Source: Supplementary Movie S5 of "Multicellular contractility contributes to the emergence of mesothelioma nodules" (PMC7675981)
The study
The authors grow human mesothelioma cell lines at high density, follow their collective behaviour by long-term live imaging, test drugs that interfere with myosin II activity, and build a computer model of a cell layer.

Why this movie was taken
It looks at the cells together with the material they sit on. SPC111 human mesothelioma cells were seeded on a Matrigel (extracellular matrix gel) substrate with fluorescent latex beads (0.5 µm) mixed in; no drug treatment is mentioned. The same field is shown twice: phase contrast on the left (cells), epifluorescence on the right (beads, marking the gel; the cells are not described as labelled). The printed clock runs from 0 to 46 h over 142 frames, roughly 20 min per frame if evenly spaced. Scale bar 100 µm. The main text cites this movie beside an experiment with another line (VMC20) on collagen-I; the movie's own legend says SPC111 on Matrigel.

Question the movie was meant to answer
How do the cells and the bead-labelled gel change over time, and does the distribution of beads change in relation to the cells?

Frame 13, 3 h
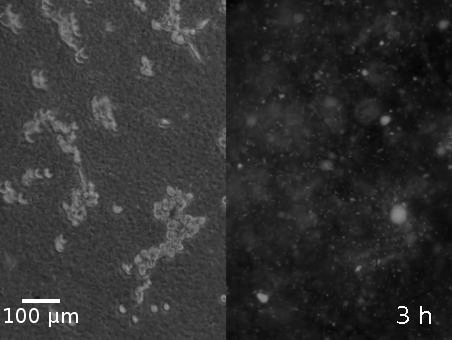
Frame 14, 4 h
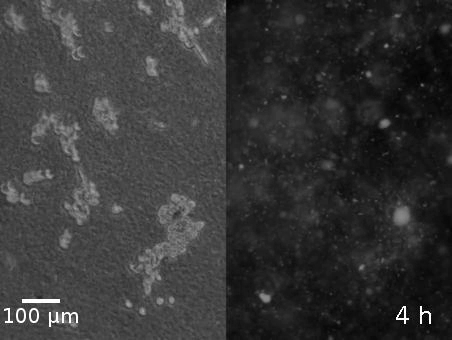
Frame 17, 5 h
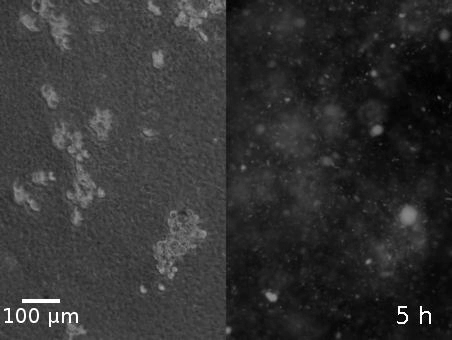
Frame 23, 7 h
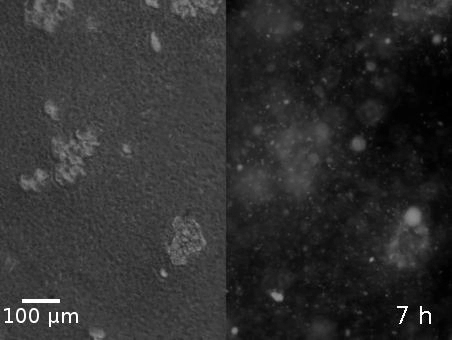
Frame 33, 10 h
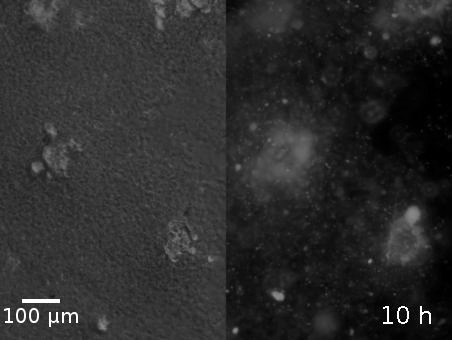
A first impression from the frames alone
A lasting bead-free zone with a fairly sharp diagonal edge opens between two pulls, consistent with gel thinning or tearing. Seen: from about 3-7 h bead signal falls between the upper and lower aggregates, reaching near background by 9 h. The zone persists to 46 h, has a fairly distinct diagonal boundary on the bead-rich side and coincides with smoother phase texture. Bead separation of about a quarter in area at 4-5 h, from the notes, supports stretching. Inference: the gel thinned to near nothing or ruptured, cutting mechanical contact between neighbouring aggregates. Tearing of Matrigel by cells has been proposed elsewhere, so the novelty lies in catching its time and place. The zone does not close as the gel moves back later, which favours irreversible damage over elastic stretching.

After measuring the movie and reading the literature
Pulling tumour cells stretch a gel patch thin
As mesothelioma cells on a soft gel pull themselves into clumps, one patch of gel beside them is stretched about twofold and loses nearly all its signal within about nine hours, and is not refilled by 46 hours, although a few beads there still move together with the gel above and below.

Mesothelioma cells seeded on bead-filled Matrigel pull themselves into clumps within hours and drag the gel along. The first reader saw a lasting bead-free zone open between two clumps and inferred that the gel had thinned or torn, cutting the mechanical link. This is one zone in one field. Gel height, a cell-free control, drug treatment and a second bead movie could not be tested, so the cause and final thickness are inferred.

The dark zone is real. In a fixed box at the right of the field the bead signal peaked at 33 at frame 11, as a bead-rich cluster crossed, fell to 12 by frame 17 and 2 by frame 29, and stayed there to 46 h; a control region held at 22-28, and phase texture faded in the same box. Dim edge illumination and a display floor at zero exaggerate the darkness without producing this sequence.

Stretch explains most of the early loss. After the cluster left to the lower right, all 35 mesh elements ending in the zone expanded between frames 13 and 17, median 1.75-fold, as brightness fell to 0.59. Independently tracked beads gave 1.71-fold (1.59-1.84; 15 of 18 tracks), nearly all along one axis, while gel near the left cluster shrank to 0.92. A cruder bead-triangle test failed by mistracking (15 of 45 triangles flipped). By frame 25 about 18% of the signal was missing beyond dilution, and the last fall is unexplained.

Two parts of the claim need narrowing. The zone is not empty: all 16 spots found there at frame 74 could be followed to frame 111. Nor is it shown to be cut off: all 16 moved left, as did 16 of 18 in the gel above and 21 of 23 around the lower clump, but 0 of 20 just across the left border. Because the gel above and the gel below were not correlated with each other (0.09), this does not prove a link between clumps either. A thin film or a partial-depth tear fits best. The displacement step at the border is not specific, since bead-rich gel shows similar steps. The dark area did not shrink as its beads moved back, which favours permanent deformation; outside pulling remains possible.

The source paper reports only bead uptake. The same group already argued that contractile cells tear the cell-Matrigel composite, and endothelial work reports limited elastic recovery. What remains new is a measured example of a known process. Confocal gel height across the zone would separate film from tear.

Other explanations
1. Full rupture exposing the dish (about 13%). For: near-zero signal, smooth phase, no refilling, and a displacement step of about 11 px over 10-20 px at the border. Against: 16 of 16 residual spots are mobile and move with neighbouring gel; similar steps occur in bead-rich gel above and below, so the step is not specific. A partial-depth tear stays open.
2. Sinking, tilt or defocus of intact gel (about 7%). For: large defocused rings near the border show features at different depths. Against: defocus should keep the haze, which is what vanishes; measured stretch predicts most of the loss.
3. Uneven illumination or display clipping as main cause (about 3%). For: right edge dimmer at f1 (12-17 versus about 30), growing zero fraction. Against: the same box rose and then fell; phase texture fell too; correction changes the intensity ratio only from 0.59 to 0.65.
4. Bleaching (about 1%): control level stable.
5. Gel digestion (minor contributor; untested): could explain the signal lost beyond dilution and the late enlargement.
6. Purely elastic stretch: disfavoured, since the dark area did not shrink (6390 to 7576 px, f75 to f111) while zone beads moved back 8-21 px; sustained pulling from outside the field is not excluded.

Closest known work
Nearest, PMC6834294 (opened; same group, cited in the source supplement): contractile cells tear up the cell-Matrigel composite; holes are hypothesised to be sites of compromised mechanical integrity; irreversible plastic deformation and breakage over hours; gel co-moves with cells. Same mechanism and gel. Left as new: mesothelioma cells, bead-measured stretch matched to loss of gel signal in one zone, and persistence of mobile beads there. Only passages around search words were read.
PMC6327038 (opened; endothelial networks): force-driven Matrigel recruitment with limited elastic recovery. Different cells; its bead tracking was in synthetic fibres.
PMC5635002 (abstract only): irreversible remodelling of collagen gels by traction.
PMC7675981 (source, opened): bead uptake only.

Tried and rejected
Recoil of the bright blob near the border (160 to 102 px, f13-28): it coincides with a single cell in phase, so not gel recoil. Patch matching clipped by its search range at f8-11. Bead-triangle areas: failed through mistracking (summed zone ratio 0.95 at f13-17 and 0.65 at f13-21, 15 of 45 and 5 of 20 flipped); replaced by forward-backward checked tracks with a robust affine fit, which also recovers contraction at the left cluster. Velocity step as proof of tearing: not specific. Leftward motion at f33-41 as gel relaxation: shared by most regions. Shared zone motion as proof of a link between aggregates: upper and lower gel are themselves uncorrelated (0.09).

